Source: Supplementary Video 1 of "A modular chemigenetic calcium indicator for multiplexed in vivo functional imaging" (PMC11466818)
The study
The authors build WHaloCaMP, a calcium indicator made of a genetically encoded protein that captures a synthetic dye, and test it in cultured neurons, brain slices, flies, mice and zebrafish larvae.

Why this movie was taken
It is part of testing the indicator in living zebrafish. The larva, Tg(elavl3:NES-WHaloCaMP1a-EGFP), 5 days post fertilization, carries the indicator in neurons throughout the brain, labeled with the near-infrared dye JF669 (brighter when calcium rises). It was paralyzed with α-bungarotoxin and embedded in agarose; no stimulus is mentioned. Light-sheet volumes 160 µm deep (4 µm steps) were taken at 4 per second with 685-nm excitation. Single panel: the red-hot colors show ∆F/F0, the relative fluorescence change, as a projection; gray is a static anatomical reference computed from the same ∆F/F0 series, so it does not report activity over time. The printed clock (min:s) runs from 00:00 to 04:09 over 500 frames, about 0.5 s per frame. Scale bar 100 µm.

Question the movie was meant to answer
Can neuronal calcium signals be followed across the brain of a living larva with this near-infrared indicator, and where and when does the signal change?

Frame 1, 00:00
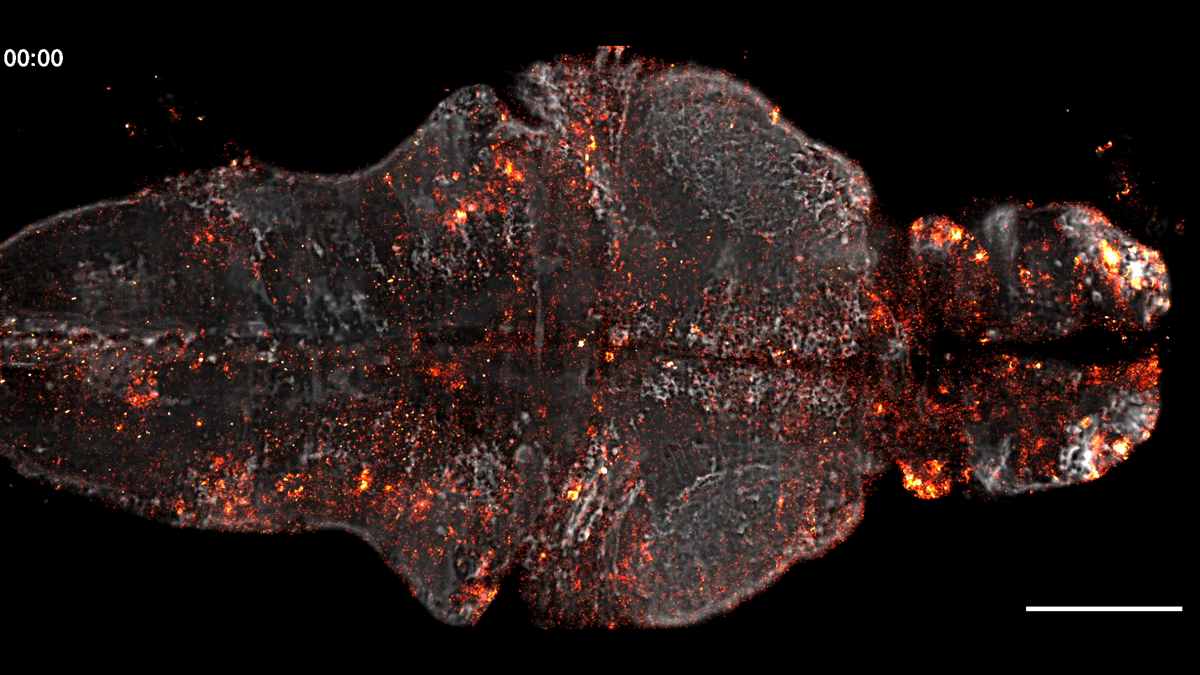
Neurons throughout this larva's brain carry WHaloCaMP1a, kept out of the nucleus by its export signal, so JF669 reports cytosolic calcium. When a neuron fires, calcium enters through voltage-gated channels and binds the sensor's calmodulin. From the indicator's design, this relieves tryptophan quenching of the dye, and fluorescence rises until pumps and exchangers clear the calcium. The experiment asks whether such signals can be followed from forebrain to hindbrain. α-Bungarotoxin blocks muscle nicotinic receptors, preventing movement while central circuits can stay active; with no stimulus mentioned, changes would most simply be spontaneous.

The telencephalon and olfactory bulbs lie at the narrow end, followed by paired lobes that are probably the habenulae, the broad optic tecta, the cerebellum and the tapering hindbrain.

At this moment the brain shows patchy calcium elevation rather than a global event. ∆F/F0 is highest in the rostral forebrain and putative habenulae, while most of the tectum is low. In the hindbrain, a compact patch beside the midline, a group of lateral patches on the same side and a smaller lateral patch on the opposite side suggest small groups of active cells or neuropil. Isolated specks, some outside the brain, are probably noise, and one frame cannot separate firing from an uneven F0 baseline.

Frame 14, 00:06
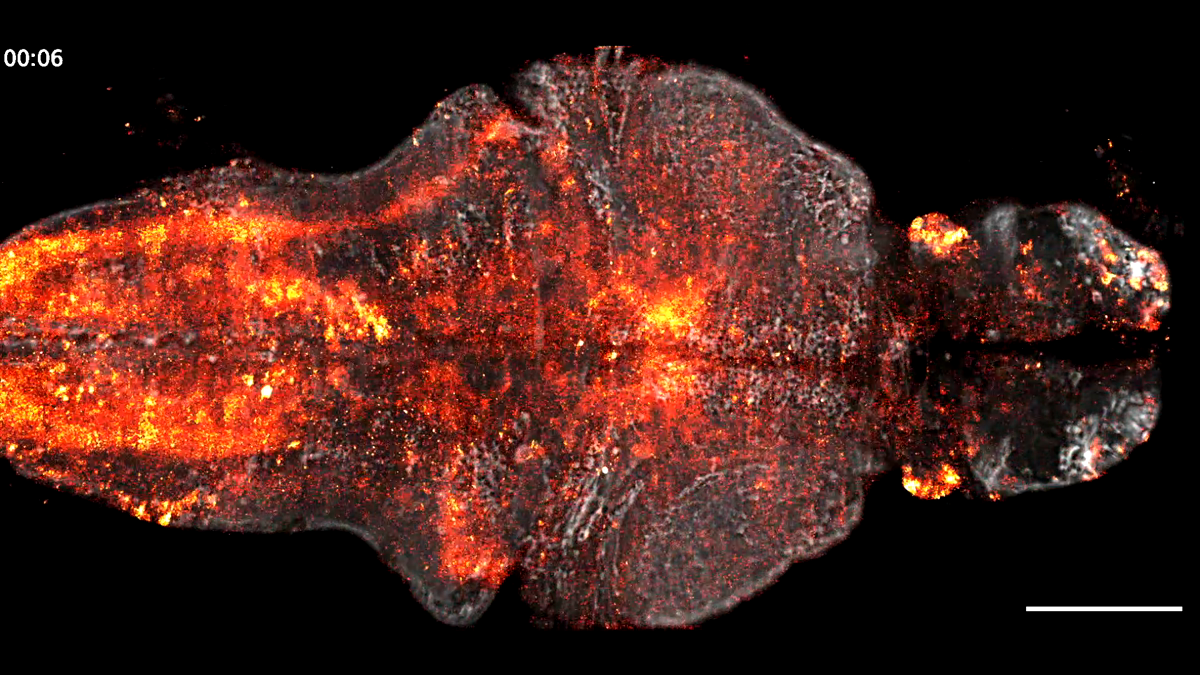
The hindbrain shifts from scattered local activity to a synchronous, bilateral calcium rise. During the first seconds the cerebellum brightens, more strongly on one side, along with a lateral hindbrain cluster; both subside by about 00:04. One compact spot, probably a single neuron, switches on and stays bright. At 00:05 the caudal hindbrain rises weakly on both sides and falls again within half a second. Then, between one frame and the next at 00:06, both halves of the caudal hindbrain light up together, along with a medial rostral group on one side, paired patches beside the midbrain midline and a lateral band reaching toward the cerebellum. An onset of half a second or less is too fast to show where it began.

This pattern suggests shared excitatory drive across reticulospinal and other premotor networks, whose axons and dendrites would account for the diffuse neuropil signal. The midbrain patches may include the nMLF, a descending motor nucleus. It could be a fictive swim attempt, but no motor nerve recording confirms this. Most of the telencephalon is not recruited and the tectum only weakly, which argues against uniform brightening. The static anatomical reference cannot reveal movement, but specks outside the brain do not brighten with the event.

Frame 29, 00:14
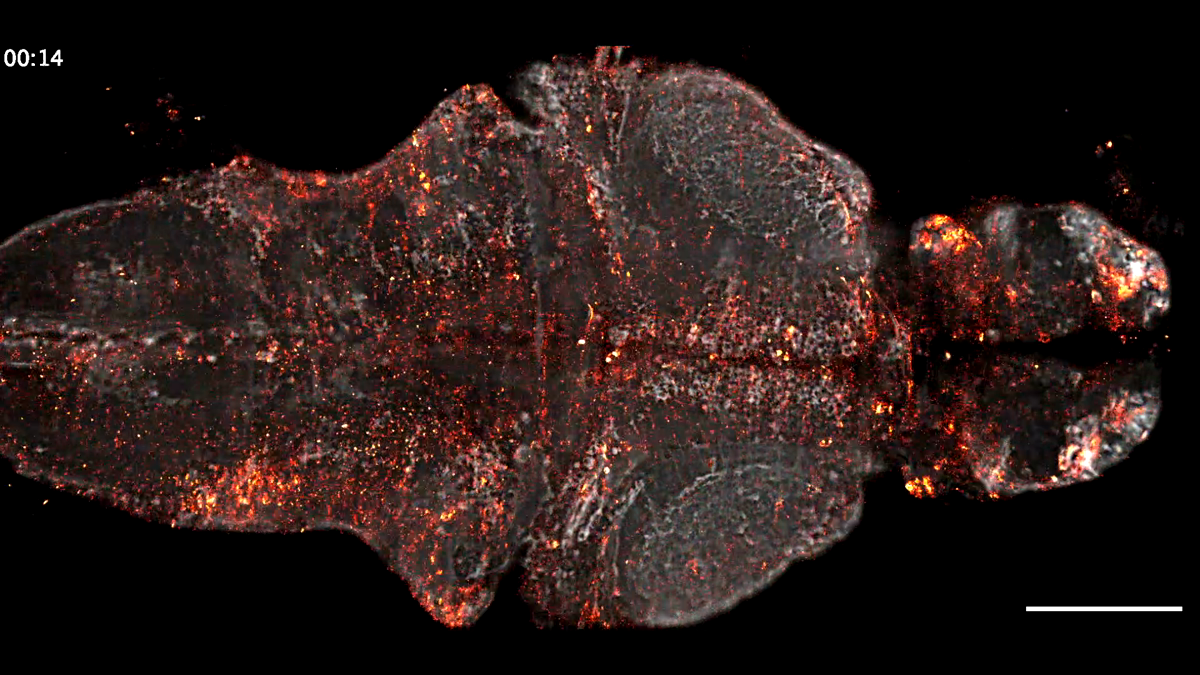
The hindbrain network fires a train of about five bursts over five seconds, then falls silent. Caudal neuropil peaks on both sides around 00:07, 00:08, 00:09, 00:10 and 00:11, losing a third or more of its signal between most peaks, so the apparent plateau is a series of recruitments about a second apart, perhaps successive fictive swim bouts. After the last one the caudal signal falls by about two thirds in half a second, so neuropil calcium clearance and dye dimming are fast.

The one-sided medial rostral group stays nearly level through the whole train and takes about two seconds to fade afterward, so it outlasts its caudal partners. Sustained firing there could maintain the drive or encode turn direction, but cell bodies may also clear calcium more slowly than thin neuropil processes. The midbrain patches fade with the hindbrain.

Activity then becomes local again: the lateral hindbrain cluster re-emerges by 00:13, and the caudal telencephalon brightens modestly on both sides before weakening. The putative habenulae dim and partly recover on their own schedule, arguing against a brain-wide artefact.

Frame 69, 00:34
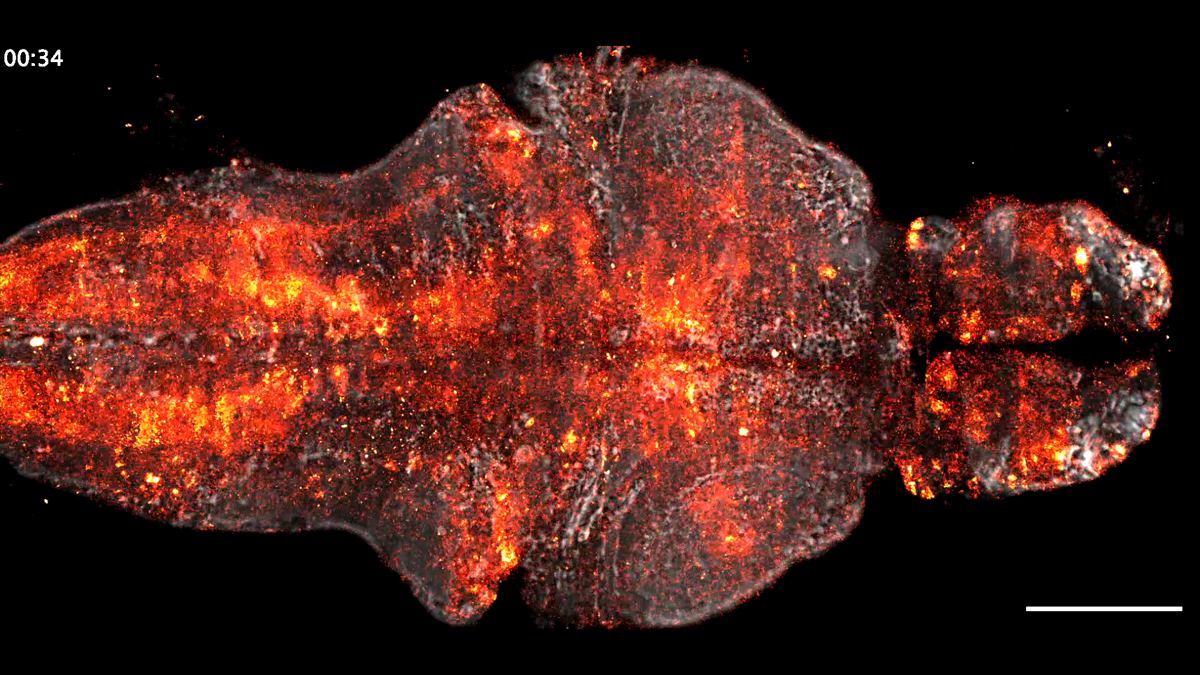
The hindbrain repeats its bilateral bursts in two smaller trains before a broader event. A weak burst at 00:16 is followed from 00:18 to 00:21 by strong bilateral caudal activity with the medial rostral group intense on the same side as before. Weaker bursts with that group follow between 00:24 and 00:27, so the network has become less excitable or its drive has fallen, and it is quiet by 00:28. Repeating one side could reflect a persistent turn bias, though the motor output is unseen.

Between these trains other circuits act alone. At 00:22–00:23 lateral rostral hindbrain and both cerebellar lobes brighten with part of one tectum. At 00:28–00:29 periventricular cells in the other tectum fire over a quiet hindbrain. Lateral hindbrain clusters follow at 00:30–00:31, larger on one side, perhaps motor or premotor neurons.

From 00:32 the cerebellar lobes and the lateral hindbrain brighten, and by 00:34 calcium is high in both hindbrain halves and the paired midbrain patches, so the same probable premotor network is re-engaged. The cerebellum, patches of both tecta and much of the telencephalon now join, perhaps through arousal-related drive or feedback from a stronger fictive motor command.

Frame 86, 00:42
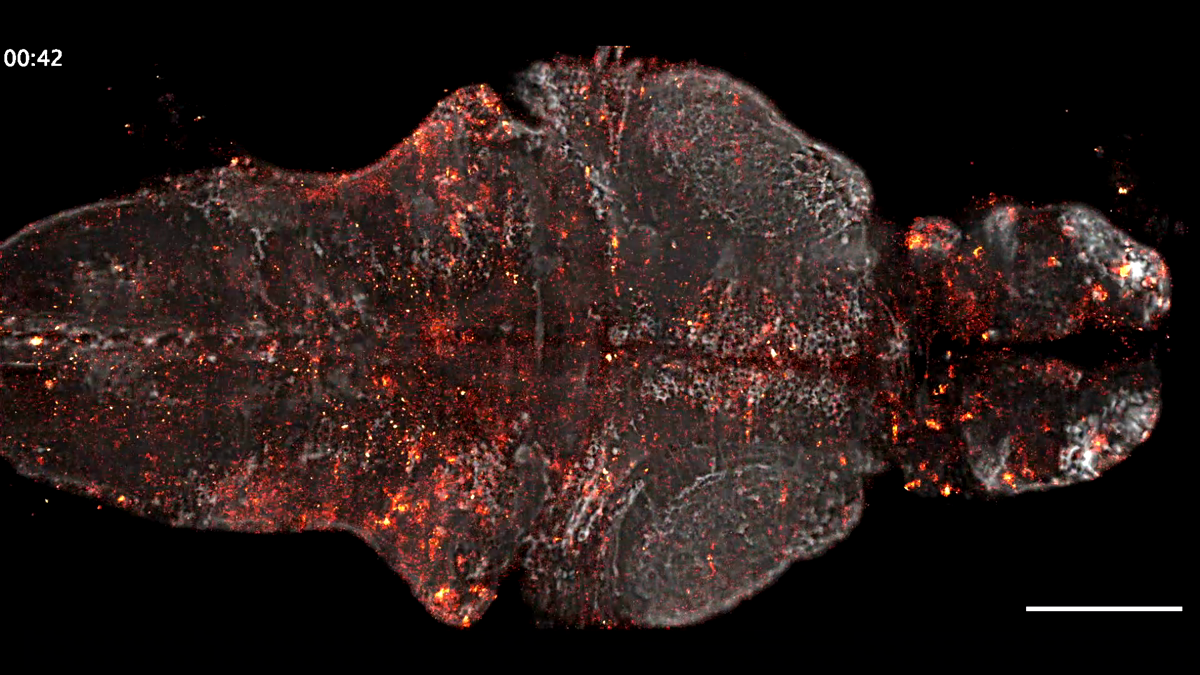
The broad event continues as a train of bursts, and its strongest caudal burst recruits a different part of the hindbrain. Both halves fire again at 00:35, while the tecta and telencephalon decline and the medial rostral group weakens. At 00:36 the caudalmost 115 µm or so of hindbrain in view becomes intensely active on both sides, in lateral longitudinal bands and many medial cells, as the rostral group keeps falling. This population is probably different from that of the usual bilateral burst. Its position next to the spinal cord could mean another motor pattern or ascending spinal input, but its sharp rostral limit could partly reflect how the volume was acquired.

Smaller bilateral bursts follow at 00:37, 00:40 and 00:41, again with the medial rostral group on the usual side, and the hindbrain is quiet by 00:42. Caudal and rostral populations can therefore be engaged in different proportions rather than always acting as one unit.

The cerebellum brightens on one side at 00:39 and remains active on the other at 00:42. One putative habenula, dim at 00:37–00:38, partly recovers from 00:39 as the telencephalon stays mostly low, again suggesting independent timing.

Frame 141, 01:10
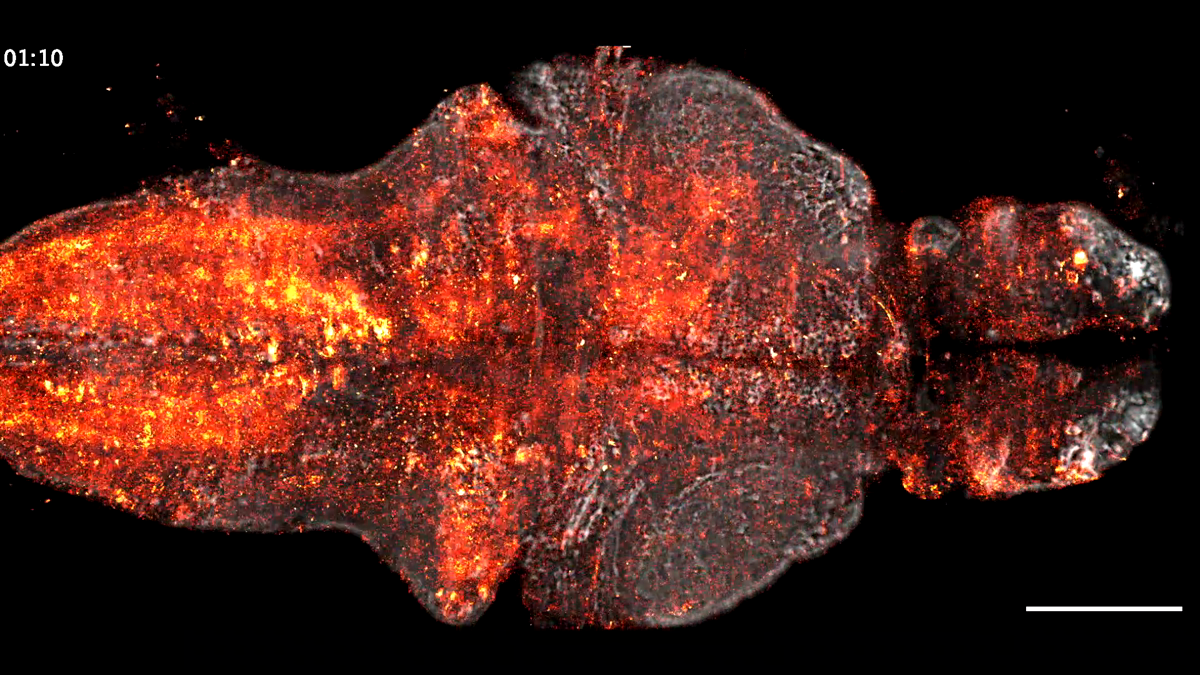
The tectum fires local assemblies, and the hindbrain enters several trains of bursts. At 00:43 periventricular cells and a neuropil patch in one tectum activate over a quiet hindbrain; bilateral hindbrain bursts follow at 00:44 and 00:45. A larger assembly grows there from 00:46, peaks around 00:48–00:49 and overlaps with hindbrain bursts at 00:50–00:52. Tectal drive could therefore contribute, yet a similar assembly at 00:55 is followed by no burst for about six seconds. Spontaneous tectal assemblies persist after eye removal in other larvae (PMC6021757), though residual visual input is possible here.

Activity moves through the forebrain in that lull: the caudal telencephalon brightens bilaterally at 00:56, then both putative habenulae and a one-sided telencephalic cluster peak at 01:01.

From 01:03 the hindbrain starts its longest train so far, with strong bilateral bursts at 01:03, 01:04 and 01:06 and a row of active cells along one lateral edge. At 01:08 the caudalmost hindbrain fires intensely with little medial rostral signal, as at 00:36. By 01:10 the full bilateral state returns with the medial rostral group, joined by the midbrain and tectum on one side and the cerebellum most strongly on the other, which may reflect a fictive turn. The putative habenulae have dimmed during the train.

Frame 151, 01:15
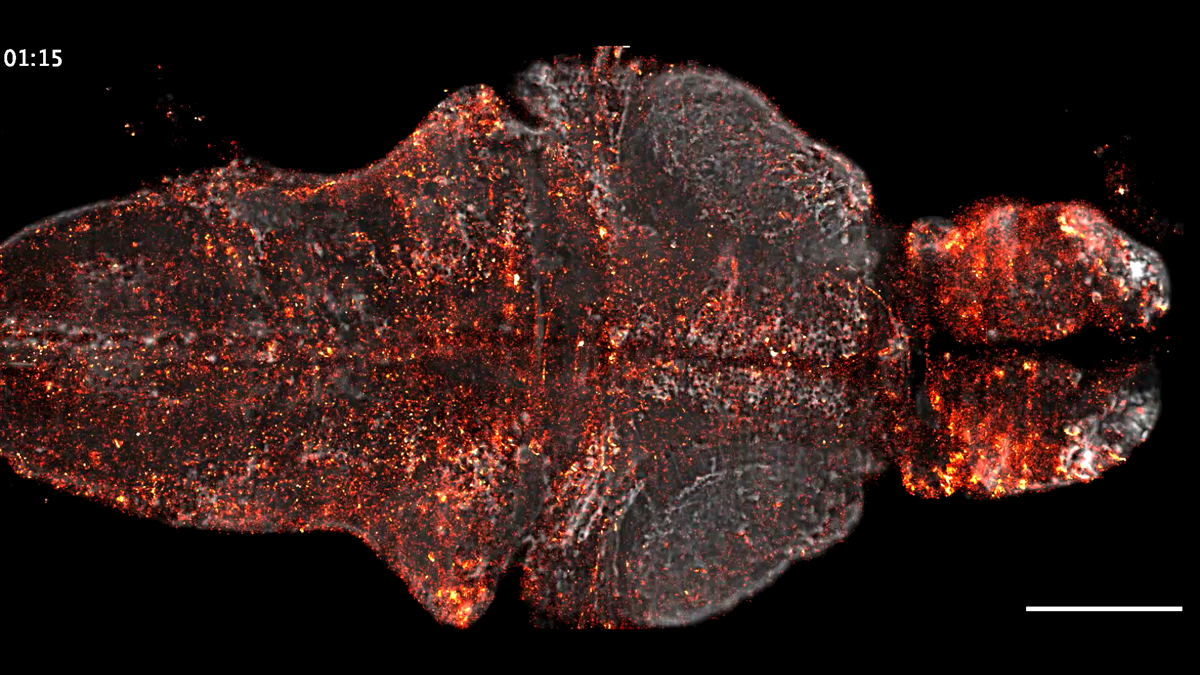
The lopsided hindbrain train ends and activity shifts into the forebrain. The more active tectum adds a compact rostrolateral patch at 01:10, probably neuropil, just before the hindbrain burst at 01:11. Half a second after that burst the caudal signal has dropped by about a third on both sides, suggesting premotor firing paused nearly together. A weak further rise at 01:12 and a diffuse decline to about 01:14 follow, so residual firing, calcium clearance and dye relaxation finish the event gradually.

The medial rostral hindbrain group on the tectum's side stays bright until about 01:12 and then fades more slowly than its caudal partners, as a one-sided group did in the first event. The tectum also fades by then, while the cerebellum, especially at its lateral tips, remains active to 01:14.

Both putative habenulae, dim since the burst train, brighten from 01:13 and are strong by 01:15 with the hindbrain silent. The telencephalon is already active on both sides at 01:11, dips near 01:13 and rises again by 01:15, so its activity is not simply post-motor. A changing internal state or independent spontaneous rhythms could explain these forebrain rises.

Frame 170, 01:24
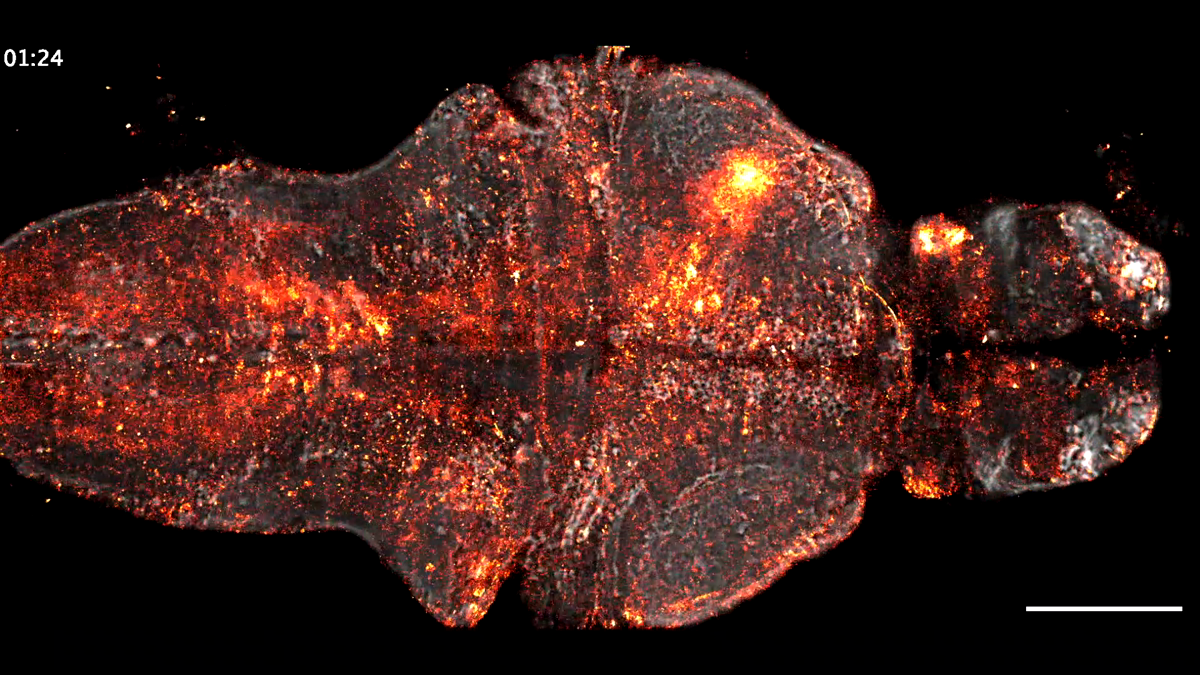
The tecta now activate local assemblies in turn, and only the last is followed by a motor-like hindbrain event. In one tectum, periventricular cells and neuropil rise at 01:16. The opposite tectum has a small rostrolateral patch at 01:18, then the first fires again at 01:20 in nearly the same place, suggesting a preferred, recurrently connected ensemble. The hindbrain stays quiet throughout, so these assemblies do not trigger it. By 01:21 the neuropil patch has largely faded while some periventricular cells remain bright, perhaps because thin processes clear calcium faster than cell bodies.

At 01:24 the other tectum activates a periventricular group and a compact neuropil patch, probably where those cells' dendrites and axons meet, while the hindbrain is still at baseline. About half a second later both hindbrain halves rise, with the medial rostral group stronger on that tectum's side. The tectum therefore comes first here. Tectal drive could bias a fictive turn, but one sequence does not establish causation, and this rostral group has led on the same side in earlier events too.

The telencephalon declines as one putative habenula intensifies, so their earlier shared rise has separated.

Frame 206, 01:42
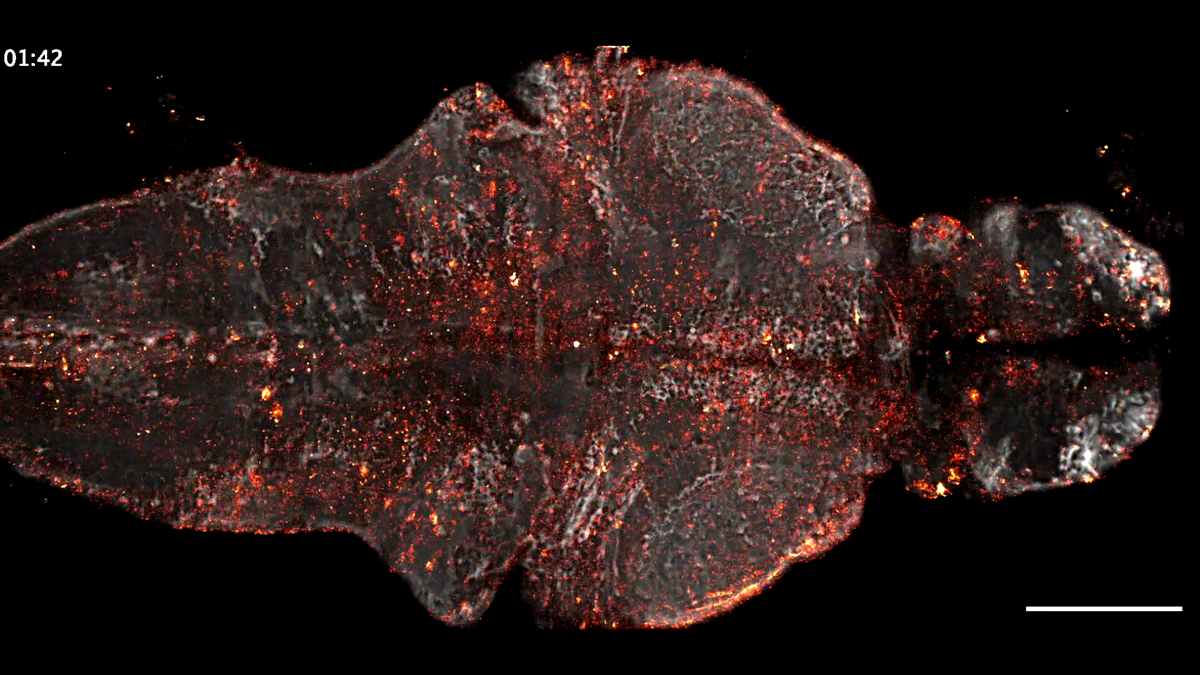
The hindbrain moves through three different kinds of activity and then rests. By 01:26 the tectal assembly and both hindbrain halves have faded. After a weak rise at 01:27, a bilateral burst at 01:28 brings back the medial rostral group on its usual side. From 01:29 to 01:31 a tight lateral cluster in the caudal hindbrain activates on the opposite side only, while the rest of the hindbrain is quiet.

At 01:31 the caudalmost hindbrain fires intensely on both sides without the medial rostral group, the same pattern as at 00:36 and 01:08 but now nearly in isolation. About a second later a full bilateral burst follows, with the rostral group, an oblique band to the cerebellum and a patch of tectal neuropil. The rostral group stays brightest as the caudal signal fades through 01:33. The one-sided cluster and the caudal burst could prime the larger event, or all three could share an upstream drive.

After a lull, the lateral rostral hindbrain and cerebellum activate bilaterally at 01:39, more strongly on one side, without the medial premotor network. By 01:42 only two compact paramedian spots, probably single neurons, stand out in the hindbrain, which suggests the indicator can detect sparse as well as network-wide activity.

